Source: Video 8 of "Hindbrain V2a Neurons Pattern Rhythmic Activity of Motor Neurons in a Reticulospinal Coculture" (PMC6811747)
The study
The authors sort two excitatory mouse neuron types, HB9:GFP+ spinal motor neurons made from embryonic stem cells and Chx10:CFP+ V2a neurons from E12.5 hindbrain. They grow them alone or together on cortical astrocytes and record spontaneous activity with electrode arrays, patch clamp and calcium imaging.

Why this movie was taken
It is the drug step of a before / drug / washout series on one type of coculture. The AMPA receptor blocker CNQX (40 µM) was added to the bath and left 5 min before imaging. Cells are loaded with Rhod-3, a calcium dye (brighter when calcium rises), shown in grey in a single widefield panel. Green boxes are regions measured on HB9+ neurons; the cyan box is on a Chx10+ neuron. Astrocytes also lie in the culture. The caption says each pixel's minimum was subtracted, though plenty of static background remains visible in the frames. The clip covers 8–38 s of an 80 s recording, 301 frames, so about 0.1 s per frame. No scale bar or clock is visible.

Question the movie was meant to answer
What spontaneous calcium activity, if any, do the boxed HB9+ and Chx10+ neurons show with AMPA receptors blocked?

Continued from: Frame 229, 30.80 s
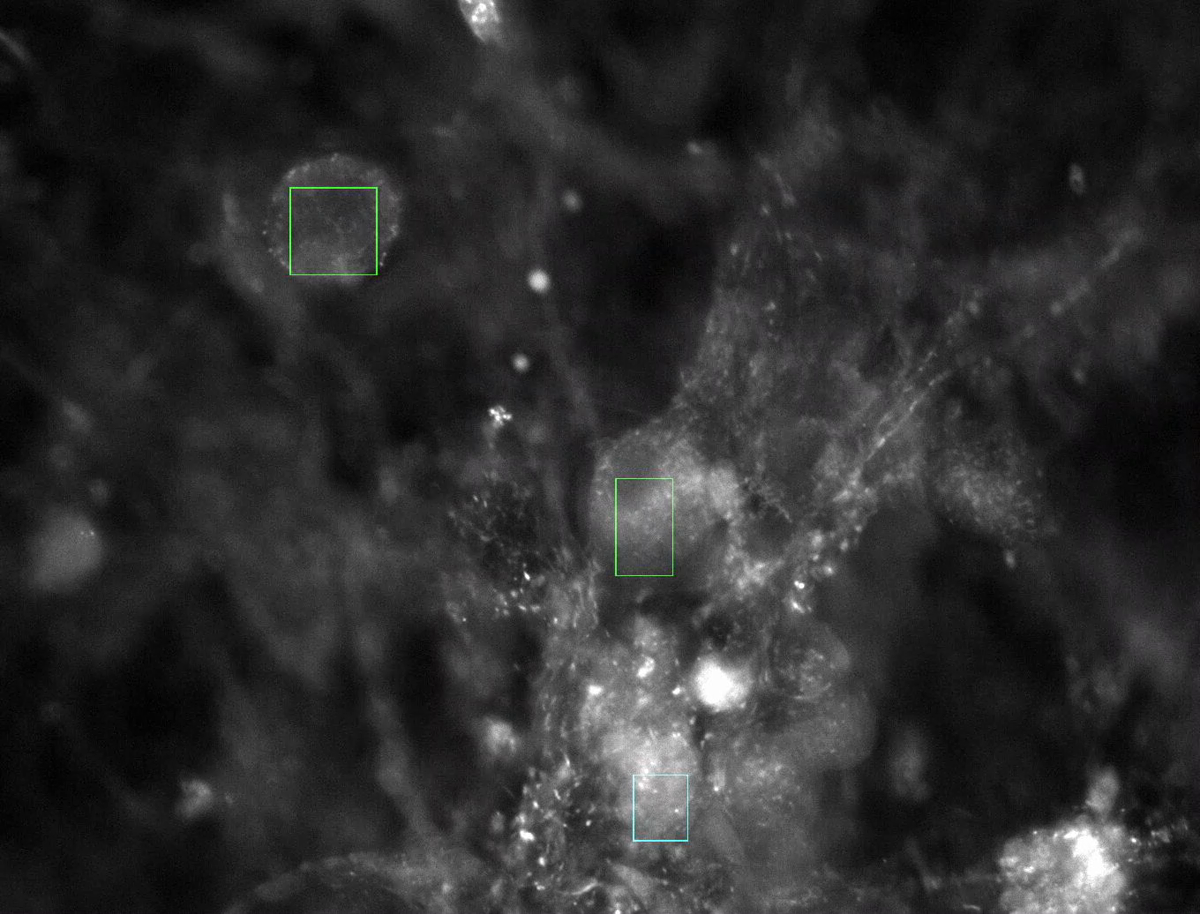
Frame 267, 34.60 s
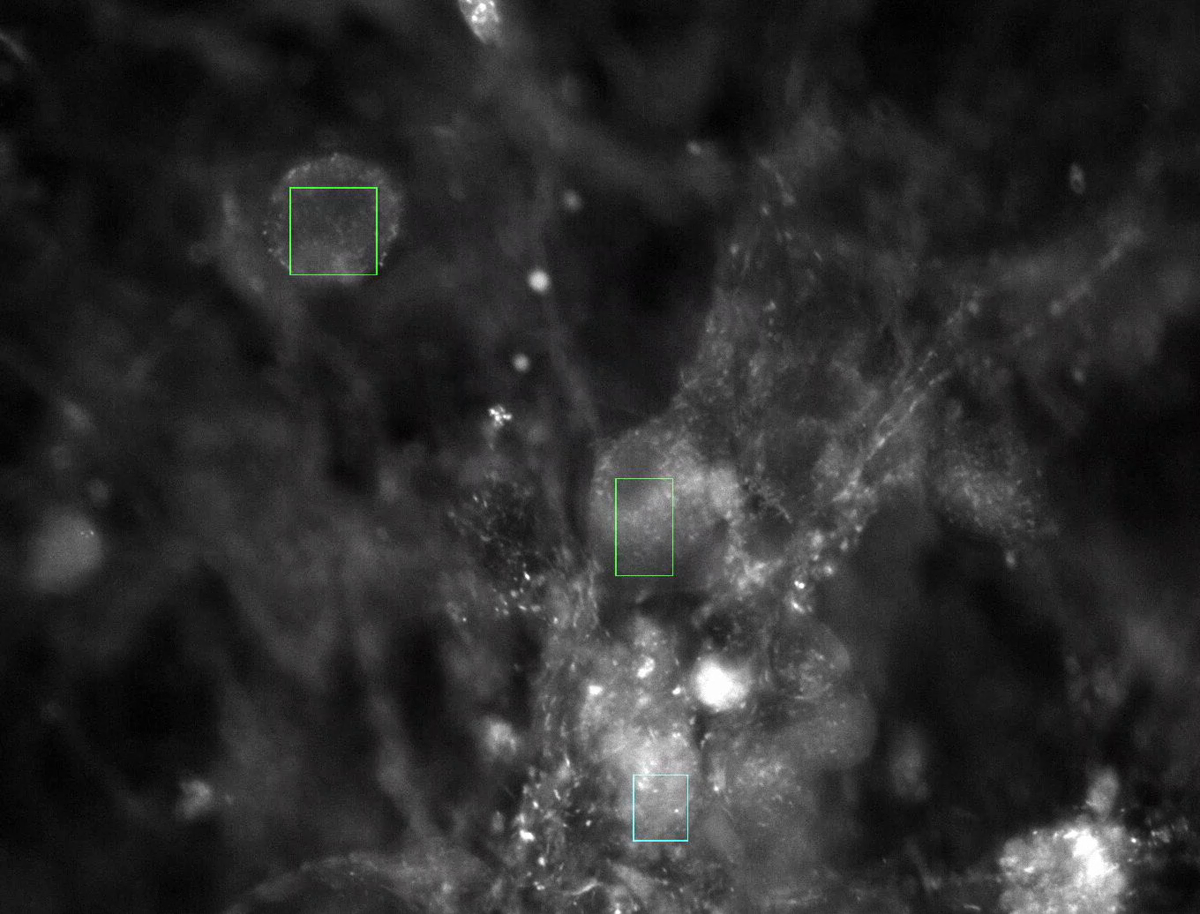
The HB9+ motor neuron resumes frequent firing, with a weak transient of about 1% at 31.6 s and a full one near 3% at 33.1 s. The branched neurite flashes by about 16% both times, so its size does not shrink with the somatic event at 31.6 s. That mismatch is easier to explain if the neurite belongs to a coupled partner that sometimes drives this soma only weakly, though spikes that fail to invade the soma fully could look similar. Neither the isolated HB9+ soma nor the Chx10+ neuron joins.

The probable astrocyte sheet is now clearing its calcium. Its signal falls smoothly from more than 30% above rest to about 15–20%, passing half of its peak near 34 s, while specks and beaded processes stay sharp. In other astrocytes, SERCA pumps refill the endoplasmic reticulum and calcium is exported across the plasma membrane as IP3 receptors close. The half-height duration of roughly 7 s is more than ten times the motor neuron's half-decay, which separates the two kinds of signal clearly even without a glial label.

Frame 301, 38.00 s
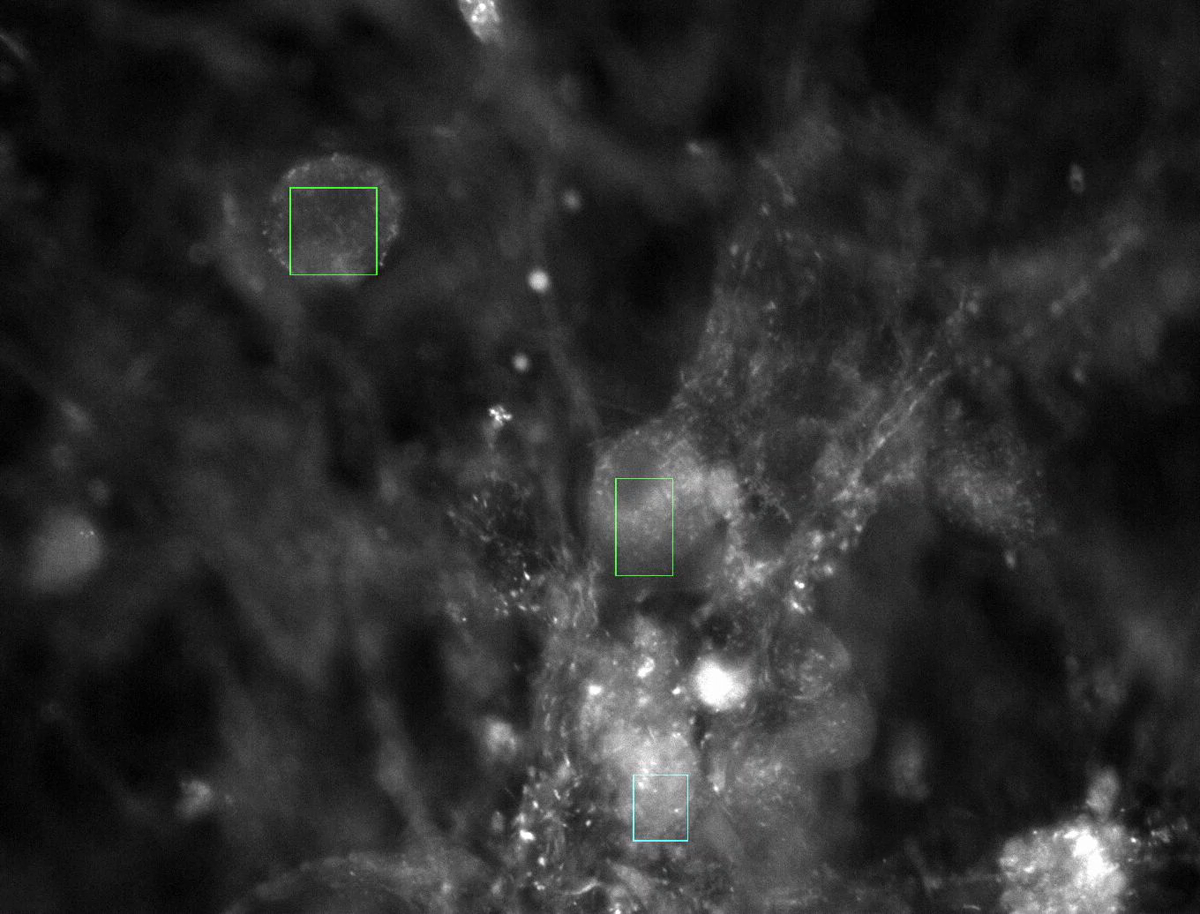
The cluster-edge HB9+ motor neuron is still firing as the clip ends, with transients of 2–3% at 35.1 and 37.8 s and a barely resolved one, about 0.5%, at 36.7 s. The branched neurite marks all three, reaching only 8% at the weak one. That makes twelve clear somatic transients in 30 s, spaced 1 to 6 s apart. The isolated HB9+ soma and the Chx10+ neuron end without a clear transient.

A different set of neurites fires at 36.6 s. Beads along the processes crossing the sheet brighten together by about 17%, with more beads across the field, and fade within a second. Simultaneous beads strung over such a distance suit a spike or short burst travelling along axons. The motor neuron responds little, if at all, as expected if fast glutamate transmission onto it is blocked.

The probable astrocyte sheet has nearly recovered, to about 10% above rest. The system under CNQX is therefore quiet as a network but not silent: individual cells still fire, probably from intrinsic drive, and glia still signal slowly.

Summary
This coculture pairs two excitatory neuron types on astrocytes, so glutamate acting on AMPA receptors is an obvious way for one cell's firing to recruit the next. With CNQX present, the boxed cells show no shared burst from 8 to 38 s, but one of them keeps firing. The HB9+ motor neuron at the cluster edge makes twelve clear calcium transients and one barely resolved one, each of the clear ones rising 1–5% within about 0.2 s and usually halving in about half a second, at irregular intervals of 1 to 6 s. A branched neurite flashes with every one. The isolated HB9+ soma and the Chx10+ neuron show no matching transient. Other beaded neurites flash separately, at about 13.2 and 36.6 s.

Slower signals run alongside. The probable astrocyte sheet is clearing one calcium response as the clip starts, rests from about 15 s, then makes a second, rising from about 25 s to near 40% at 29–30 s and falling to about 10% by 38 s. Small cells beside the Chx10+ neuron and beside the firing soma also make slow rises.

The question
With AMPA receptors blocked, one boxed HB9+ neuron shows repeated small, brief transients, while the other HB9+ neuron and the Chx10+ neuron show none that is clear. Steps of about 1% in the Chx10+ box at 15.7 and 16.4 s cannot be separated from light from a brightening neighbour. The companion recordings before the drug and after washout show something different: all boxed cells rise together in bursts of several seconds, roughly 10–60% in size and about 8–13 s apart. So the coordinated bursting is missing here, while single-cell firing persists. Those recordings show other fields, so this set does not follow the same cells through block and recovery, and the clip covers less than half of the 80 s recording. Spikes too small for the dye could be missed.

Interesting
The persistent motor neuron firing is probably intrinsic. In spinal cord slice cultures CNQX also removed network bursts and left asynchronous firing, which riluzole abolished (PMC7198714). The firing is clear; its cause is not. Riluzole, then NMDA and nicotinic blockers, added during patch recording would test it.

The branched neurite fires with the soma every time, but stays strong when the soma's transient is weak at 31.6 s. It may be part of the cell, or a partner linked by gap junctions or non-AMPA synapses; rodent motor neurons are electrically coupled at birth (PMC4395398). The pairing is clear and the link is a guess; filling the soma with dye and adding a gap junction blocker would decide.

The glial response spreads through the sheet with no AMPA receptors available, and the motor neuron's longest pause, 24.6 to 30.4 s, overlaps its rise. The response is clear, its glial identity is probable, and an effect on the neuron is speculative from one overlap. GFAP-driven GCaMP with IP3-receptor knockout, and longer recordings to see whether pauses follow glial rises, would test both.

